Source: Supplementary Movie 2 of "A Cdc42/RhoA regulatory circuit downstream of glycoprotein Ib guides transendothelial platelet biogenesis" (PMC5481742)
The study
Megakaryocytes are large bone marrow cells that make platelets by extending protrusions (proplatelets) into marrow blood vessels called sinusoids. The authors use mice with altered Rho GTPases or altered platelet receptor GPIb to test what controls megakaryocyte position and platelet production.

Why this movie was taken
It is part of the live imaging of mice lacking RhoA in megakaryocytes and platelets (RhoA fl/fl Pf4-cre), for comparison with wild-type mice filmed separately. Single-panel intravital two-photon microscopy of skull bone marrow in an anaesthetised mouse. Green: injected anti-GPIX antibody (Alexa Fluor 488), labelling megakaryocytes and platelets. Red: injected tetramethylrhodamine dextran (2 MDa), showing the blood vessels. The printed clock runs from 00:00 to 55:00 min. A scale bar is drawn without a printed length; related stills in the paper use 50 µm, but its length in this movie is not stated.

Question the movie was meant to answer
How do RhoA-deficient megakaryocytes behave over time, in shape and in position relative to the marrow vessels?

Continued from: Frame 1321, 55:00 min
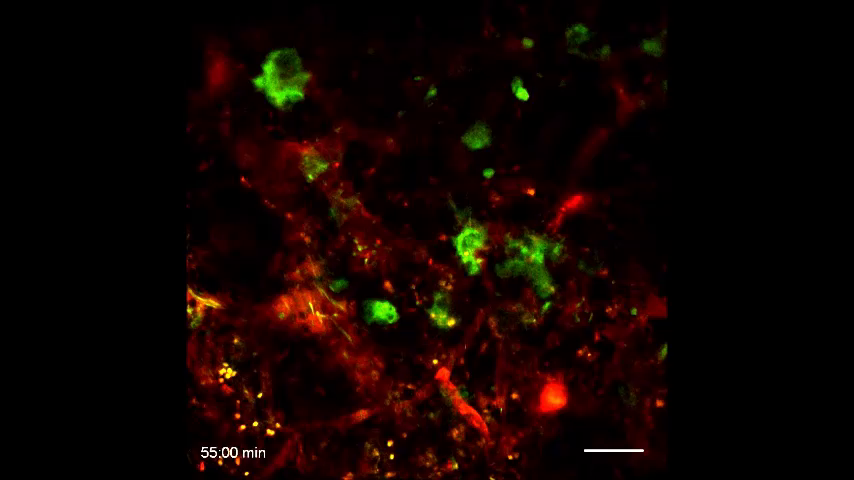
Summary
Megakaryocytes normally keep their bodies outside marrow sinusoids and send proplatelets or thicker protrusions into the blood (PMC6211653). Here, without RhoA, GPIX-labelled megakaryocytes in the marrow space kept their positions for 55 minutes, while several bodies at one sinusoid moved in the same direction or disappeared. A rounded cell at the junction faded by 03:30, and a smaller body crept along the upper branch before fading by 09:50. From about 14:00 a dim body beside the blocky megakaryocyte passed around it, reached the junction wall by 21:45 and overlapped the lumen by 24:20–26:50; the blocky cell did not shrink, so this was almost certainly a second cell. It moved into the upper branch from 30:00, and a body probably the same slid on to the edge of the field by about 42:15. The hollow megakaryocyte shifted toward the junction by 50:40, lay in the lumen at 51:40 and was gone at 51:45. Slow depth drift, with steps near 19:00 and 27:30 and a reset at 30:00, makes gradual fading uncertain but not these sideways paths.

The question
The movie largely answers it for this field. RhoA-deficient megakaryocytes behaved according to location: ragged marrow cells stayed anchored, whereas bodies at the sinusoid lengthened, slid along the vessel and left. The path from about 14:00 to 42:15 is the best evidence for a megakaryocyte passing from marrow into a vessel, and 51:30–51:45 for release of a whole cell into flow. The endothelium is unlabelled, so the crossing itself was not resolved, and identity of the first body is probable through its dim stretch at 34:40–37:30. In the separate 30-minute wild-type movie, the bright megakaryocytes held their positions and no comparable body was noticed travelling along a vessel. One field per genotype supports, but does not prove, a RhoA effect. Weak contractility is not established as the cause, because cultured RhoA-null megakaryocytes were stiffer under aspiration (PMC3720647).

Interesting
1. A small GPIX-positive knob stayed at the junction wall after the large body passed (visible at 36:55 and 55:00). A dim patch already lay there near 27:00, so it may be a separate wall-bound structure rather than a torn-off foot. Its persistence is clear, its origin uncertain. Fast volumetric imaging with membrane and endothelial labels could reveal a link.

2. The large body took minutes to travel while platelets or fragments streaked past, yet the hollow cell vanished within seconds of reaching the lumen. The first may roll, adhere, fit tightly or crawl; the second probably lost its last hold. Slow and fast displacement are fairly certain; the mechanisms are not. Flow measurements and blocking integrins or GPIb could separate these explanations.

3. Round spots carrying both GPIX antibody and dextran among the vessels near the junction increase from 00:00 to 29:50, drop at the 30:00 reset and increase again to 55:00. They therefore mainly follow depth, so accumulation over time is not shown. They may be phagocytes that took up tracer with antibody, platelets or debris, with low confidence. Macrophage labelling, isotype-control antibody and depth-matched imaging would test this.

